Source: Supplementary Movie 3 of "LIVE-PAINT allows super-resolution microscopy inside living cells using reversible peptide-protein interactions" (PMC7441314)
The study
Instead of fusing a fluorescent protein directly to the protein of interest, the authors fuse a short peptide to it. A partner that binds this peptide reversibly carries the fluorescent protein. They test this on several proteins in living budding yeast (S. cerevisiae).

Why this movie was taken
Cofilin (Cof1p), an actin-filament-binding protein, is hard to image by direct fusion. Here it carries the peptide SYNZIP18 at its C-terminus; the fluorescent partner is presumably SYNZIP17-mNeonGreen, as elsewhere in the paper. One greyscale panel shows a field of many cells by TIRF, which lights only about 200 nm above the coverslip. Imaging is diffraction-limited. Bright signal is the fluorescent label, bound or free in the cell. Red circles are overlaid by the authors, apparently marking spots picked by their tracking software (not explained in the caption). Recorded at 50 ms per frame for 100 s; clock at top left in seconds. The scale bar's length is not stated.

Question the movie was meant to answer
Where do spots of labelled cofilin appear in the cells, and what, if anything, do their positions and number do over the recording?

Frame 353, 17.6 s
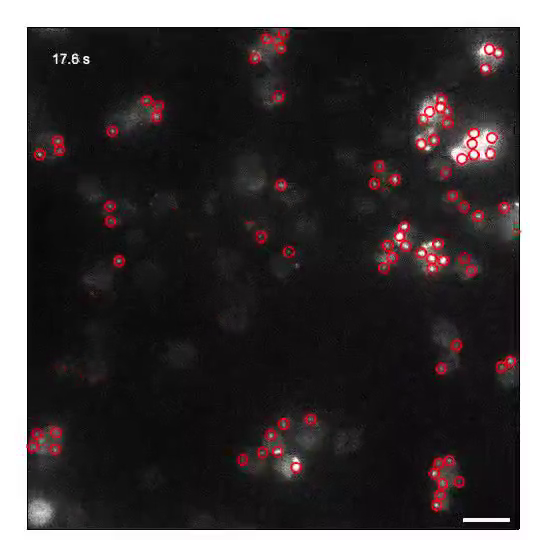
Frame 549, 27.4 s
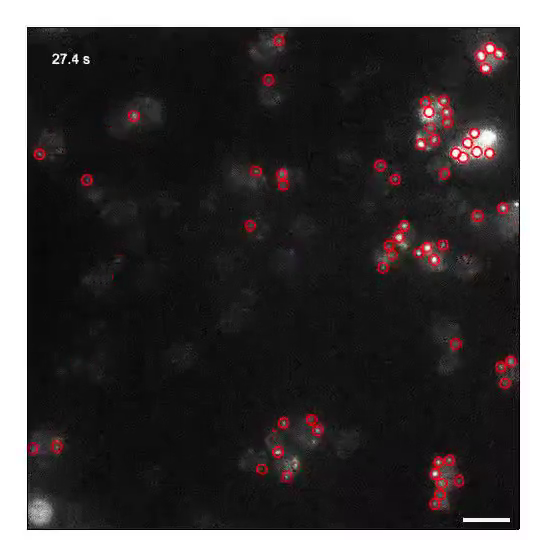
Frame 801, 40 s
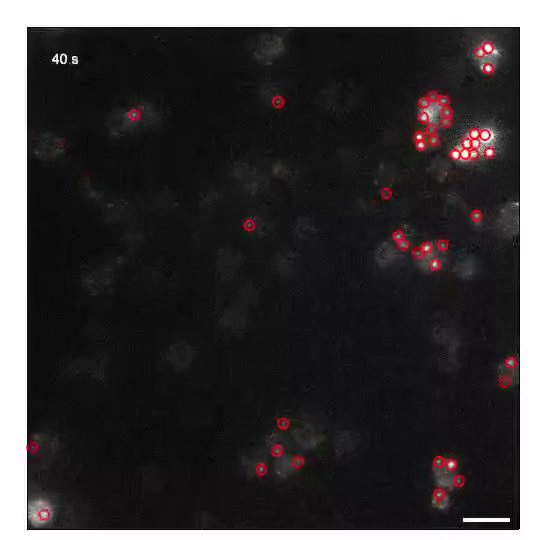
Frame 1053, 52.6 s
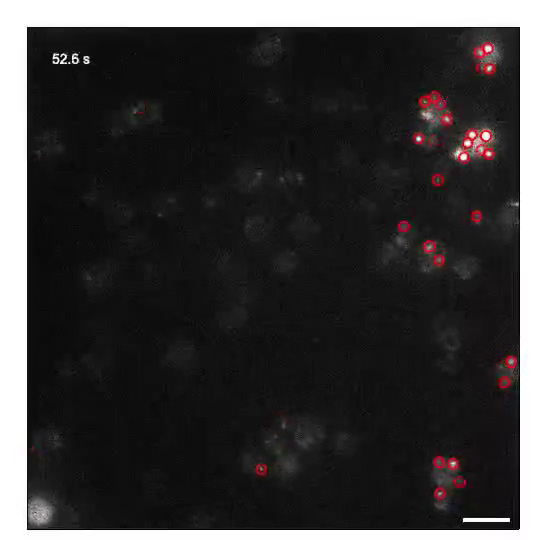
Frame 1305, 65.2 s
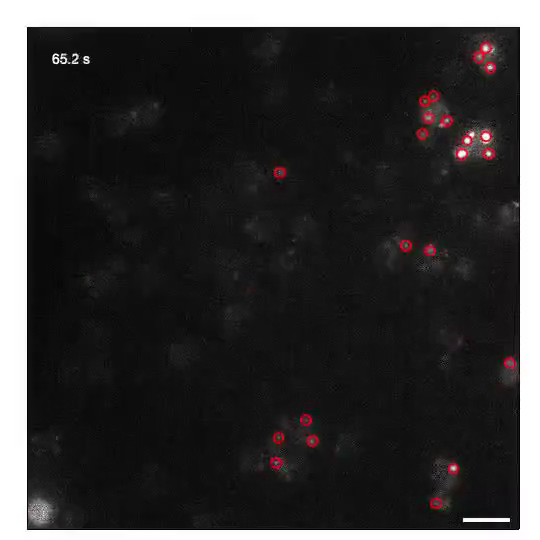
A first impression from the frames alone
A cofilin site nearly doubles in brightness just before it starts to slide along the cell edge. Seen: the site brightens from about 33 s while most label in the field fades, starts sliding along the edge from about 35 s and settles by about 44 s, while other sites in the cell stay put. Known: cofilin binds ADP-rich actin and severs it, so it normally marks patches about to come apart, and it can stay on a patch during internalization. Inference: recruitment and the start of movement may be linked. Possible causes are cofilin-driven release of a patch from its cortical anchor, a vesicle with an actin coat captured by a cable, or two patches merging and then travelling. A structure that gains cofilin and then moves as one piece is not the simple load-and-disperse picture.

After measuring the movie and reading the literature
One cofilin spot brightens, then slides
One labelled cofilin spot in a yeast cell nearly doubles in brightness about two seconds before it slides along the cell edge, but across the field brightening did not predict sliding, a second faint spot appears beside it, and the authors already show this spot moving.

The causal reading fails the one test the movie allows. Among tracked sites lasting at least 10 s, 3 of 20 clear rises were followed by sliding, against 3.2 expected from random times in the same tracks (p=0.71), and 1 of 27 movement onsets followed a rise. The first, pooled comparison looked kinder (15% against 5.8%, p=0.11) but mixed still and mobile tracks. A second channel, drugs or a severing mutant would be needed to go further; they are not available here.

The observation itself, in 1 site of 1 cell, is real. On the upper-right rim of the lower-right cell the background-corrected signal rises from about 103 to 170 display units, mostly between 33.0 and 33.8 s, while the centroid is fixed; sliding starts at 35.6-35.8 s and covers about 7 px by 44 s. Most tracked sites do not brighten then (median ratio 0.98, 42 tracks) and drift is negligible. Movie 4, a separately encoded crop of the same event, shows the same step and onset, so it is not a compression artefact, but neither is it a repeat. 'Settles' is too strong: the spot drifts back, creeps on and jumps near 70 s, this time while dimming.

Other facts also count against the link. This site stepped up at about 14 s and stayed still for 20 s. A bud site brightened almost simultaneously at 33 s, and the upper-left neighbour at 22 and 28.5 s, without sliding. A faint second source appears roughly 0.6 um away, on the side of the later motion, at the time of the rise, and Fig. 6b has a second track beside the main one on that side, of unstated time. It is too weak and distant to make the core brighten, but arrival of a neighbour is a live alternative; clipping at 37-39 s and the red ring block a sum test. More label need not mean more cofilin, and a small axial shift would look alike (inference).

The authors already show what appears to be this cluster, in Fig. 6b-d and Movie 4, dim at 18.8 s and bright at 24.5 s on their clock, without comment on brightness; Figs S4 and S11 add no timing. Cof1 is known to load soon after actin and stay on patches as they internalise (PMC5014199). The spot was followed for over 60 s, as one track in Movie 4 but with a link break near 51 s in my tracking of Movie 3; imaging in water may slow turnover (inference). What is left as new is one sequence of events, with no sign that it is a rule.

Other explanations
1) Second source interacting or merging (about 0.25; can overlap with the best explanation). For: the lobe appears at the rise on the side of the later motion, in both movies; Fig. 6b has a separate green track close beside the red one on that side (its time is not given); fitted width 1.7 to 2.2 px after motion. Against: the centroid stays put while the core brightens, the lobe is too far and dim to supply the rise, the slide does not run exactly to it, and width may be inflated by clipping.
2) Causal cofilin recruitment releasing the patch, or coated vesicle captured by a cable (about 0.08). For: order in 1 case; Cof1 loads before patches internalise; vesicles travel on cables. Against: a check test, slow and reversing motion, no second channel.
3) Local axial shift into the TIRF field (about 0.05). For: a bud site brightens at the same moment. Against a field-wide focus change: median 0.98, neighbours fall. A local shift stays possible.
4) Encoding, display or ring artefact (about 0.02): the step is in Movie 4 too.
Across all of these, label exchange of the reversible tag cannot be told from more cofilin.

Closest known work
Nearest: PMC5014199 (opened in passages): Cof1-mRFP arrives at yeast actin patches soon after actin and Arp2/3 and persists during internalisation; lifetime 21.5 +/- 8.9 s in wild type, 58 +/- 31 s in a quadruple disassembly mutant; actin coats stay on vesicles after inward movement. Same: cofilin loads, then the patch moves still carrying it. Differs: inward rather than along-edge movement, shorter wild-type lifetime.
PMC7441314 (source; opened in passages): same cluster, path and MSD; no intensity analysis.
PMC4775215 (opened in passages): vesicles associate with cables about 4.6 s and move about 0.4 um; in pan1-18TA over 30 s and over 3 um. Differs: no cofilin.
PMC5349148 (search opening only): glucose depletion shifts patches into mother cells; relevant to water imaging.
Left as new: only the rise-then-slide order in a single cluster, with no support as a rule.

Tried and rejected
Stage drift, field-wide brightening, encoding artefact (rejected). A rise-before-motion rule over 152 tracks of at least 10 s: pooled test and within-track random-time test, neither supports it. Gaussian fit for merging: inconclusive because of clipping and the ring overlay. Literature searches for cofilin rise before along-edge patch motion found no match, in the openly licensed papers only.

